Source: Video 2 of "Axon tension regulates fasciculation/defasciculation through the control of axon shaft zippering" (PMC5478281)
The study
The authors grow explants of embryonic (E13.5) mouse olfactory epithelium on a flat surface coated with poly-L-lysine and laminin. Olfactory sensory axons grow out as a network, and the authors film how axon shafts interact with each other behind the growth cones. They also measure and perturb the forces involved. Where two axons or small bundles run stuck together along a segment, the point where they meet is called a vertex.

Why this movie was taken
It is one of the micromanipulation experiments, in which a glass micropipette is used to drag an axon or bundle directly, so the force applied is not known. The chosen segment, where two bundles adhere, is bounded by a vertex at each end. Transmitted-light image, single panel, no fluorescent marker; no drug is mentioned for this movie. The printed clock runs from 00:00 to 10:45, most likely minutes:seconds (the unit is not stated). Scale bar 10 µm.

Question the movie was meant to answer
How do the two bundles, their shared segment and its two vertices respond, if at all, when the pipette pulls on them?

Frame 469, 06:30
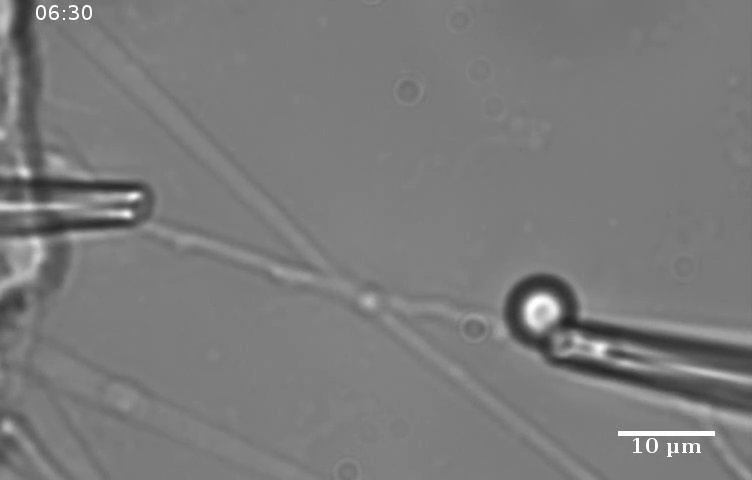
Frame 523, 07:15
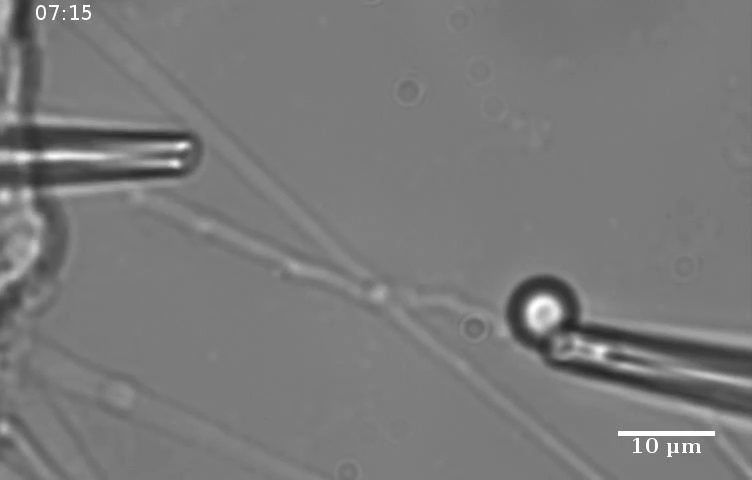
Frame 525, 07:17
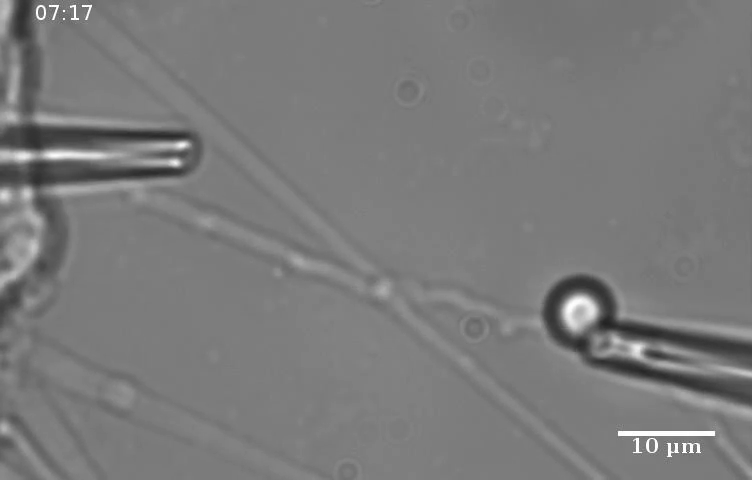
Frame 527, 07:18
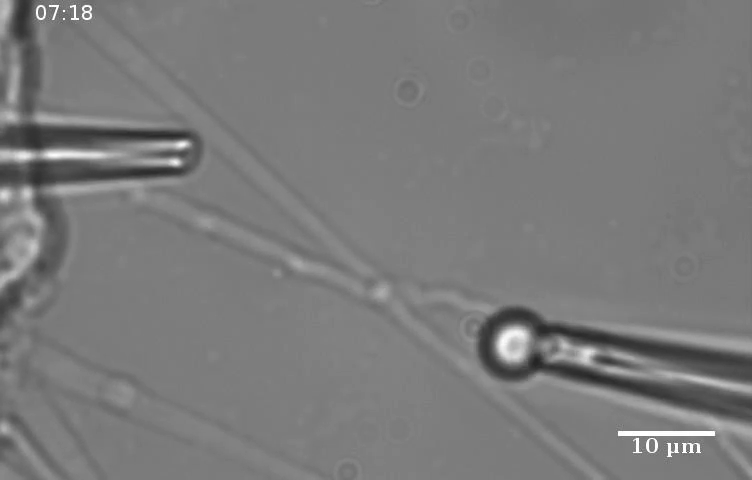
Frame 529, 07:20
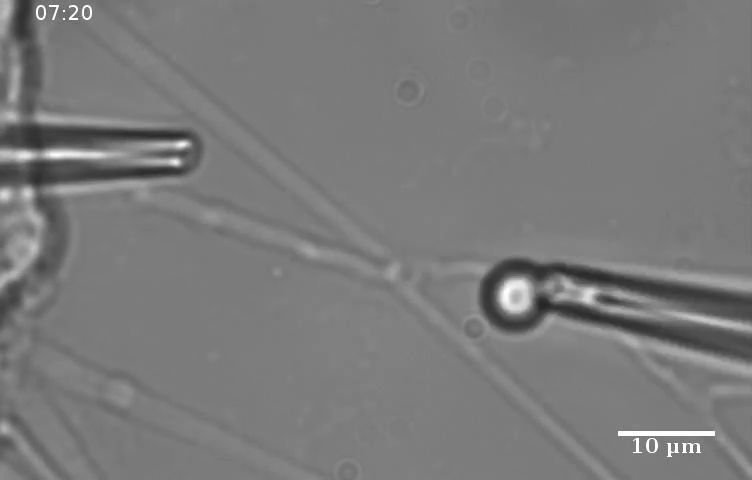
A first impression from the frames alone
The shared segment shrinks to a near four-way junction, then a new transverse link grows: a T1-like neighbour exchange in an axon network. Frames show the shared segment shortening to about 5 µm at 06:30 and 2–3 µm from about 07:07. The two main shafts part between about 08:37 and 08:53, and a continuous strand about 5–6 µm long lies between them at 10:07. The network goes from an H whose bar is the zippered segment to an H whose bar is a thin strand in a new orientation. This resembles the edge-shrink, edge-growth exchange known in foams and epithelia, so unzipping may rearrange a network instead of simply freeing two bundles. The comparison is inference: the strand could be a passive tether drawn out between shafts that just separated.

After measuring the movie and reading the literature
Unzipped axon bundles stay joined by one strand
In the one film where two bundles of nerve fibres came apart after being pulled, they did not come completely free: a thin strand, apparently left over from their contact, was drawn out to about 5 micrometres and still joined them when the film ended.

What could not be tested comes first. The movie has no label and no z-stack, it holds one parting event, and it ends before the strand's fate is known. Attempts to weigh the strand's load from junction angles failed. A true T1 exchange, the neighbour swap of foams, is therefore not shown.

What is seen: two olfactory axon bundles share an adhered segment that shrinks under the pull until its left end reaches a bright varicosity. The contact does not pass through a clean four-way point. From 07:26, as the pipettes are withdrawn, a hole opens inside it, leaving two attachments. The left one lets go at about 08:50. The right one appears to persist as the strand. In 1 of 1 parting event, the bundles are still joined at the last frame.

The strand lengthens from 1.2 to about 5.2 µm at 1.3 µm/min on average, with a brief pause and no step at parting. The sharp line at 10:07 follows a focus change between frames 727 and 729. In focus, its contrast exceeds all 500 random background segments. In the blurred frames before, a link is measurable but halos from the neighbouring shafts could contribute, so continuity is likely rather than proven.

The upper junction moves about 2.9 µm toward a bead on the upper shaft. The lower end shows no net shift from its varicosity but fluctuates by about 1 µm. I infer that a thin element is being peeled out of the upper bundle; shortening of that wavy shaft would look similar. Both shafts look bent toward the strand, which suggests load without measuring it.

The best explanation is an entangled zipper, in which one thin axon or branch spans both bundles and stays behind. The paper's electron micrographs classify 28% of vertices as entangled, and Video 3 opens a similar strut in a stretched vertex, without parting. A membrane tether or lateral protrusion, as in the paper's Fig. 4G, is the main rival and remains open.

Connections do swap as in a T1, but the new bar is a thin leftover of the old contact. The paper had already raised the comparison: it says T1 has no analogue in axon networks and cites this movie as complete separation. What is left as new is narrow: in this single movie, separation is not complete by the last frame. I found no other report of that. Sparse membrane and microtubule labelling with longer recording would decide between axon and tether.

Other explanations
1. Membrane tether or lateral protrusion stretched between the shafts (about 30%). For: thin, straight, smooth lengthening; Fig. 4G shows protrusions attached to nearby axons. Against: contrast about half that of a shaft and presence at the contact before parting; neither is decisive. Labels would be needed; untested.
2. True T1 exchange with a new zippered edge grown by tension and adhesion (about 5%). For: connectivity swaps from {upper-left, lower-left}-{upper-right, lower-right} to {lower-left, lower-right}-{upper-left, upper-right}, and the upper junction travels. Against: no clean four-way point; the bar is a thin remnant, not two bundles zippered in a new direction. The force-balance test this needs was tried and failed.
3. Separate axon above or below the plane, brought into focus (about 4%). Against: it ends on both shafts, and a link is measurable before the focus step, with the halo caveat. No z-stack exists.
4. Focus or compression artefact (about 1%). Against: contrast in the focused frames exceeds all 500 background segments, and the strand persists to the end.

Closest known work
Nearest: PMC5478281 (source; opened in passages). Same movie and same T1 question, answered no; entangled vertices and protrusions described. Left as new: in this one event a thin link remains at the last frame, so separation was not complete.
PMC4699001 (opened in full): same system; zippering at 0.2-1 µm/min spontaneous and 1-3 µm/min induced, the same order as the 1.3 µm/min lengthening here; no links, no T1.
PMC8843091 (opened at search words): a C. elegans neurite zippers onto one neighbourhood while unzippering from another; partner exchange by adhesion and tension, but in vivo, one neurite, no strand.
PMC8211246 and PMC10042865 (search listings only): T1 in tissues and foams, no axons.
Searches in checks listed no report of T1 or a residual strand after axon unzippering.

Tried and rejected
Strand as a new structure at 10:07: rejected, a focus step makes it sharp. Tension ratios and junction angles: withdrawn; upper ratios of 3.5-121 are meaningless, lower ones ran 0.25-0.87 depending on fit, and several fits stuck to their guide lines. Thinning with length: not judged, contrast falls together with focus. Tracking of a left-shaft varicosity failed (green mark off the shaft) and is unused. Automatic dust tracking wandered; template matching gives at most 1 px offset from frame 541 on, with scores of 0.73-1.0, but about 2 px with poor scores of 0.46-0.55 before that. A spontaneous T1 in Video 1: none established.

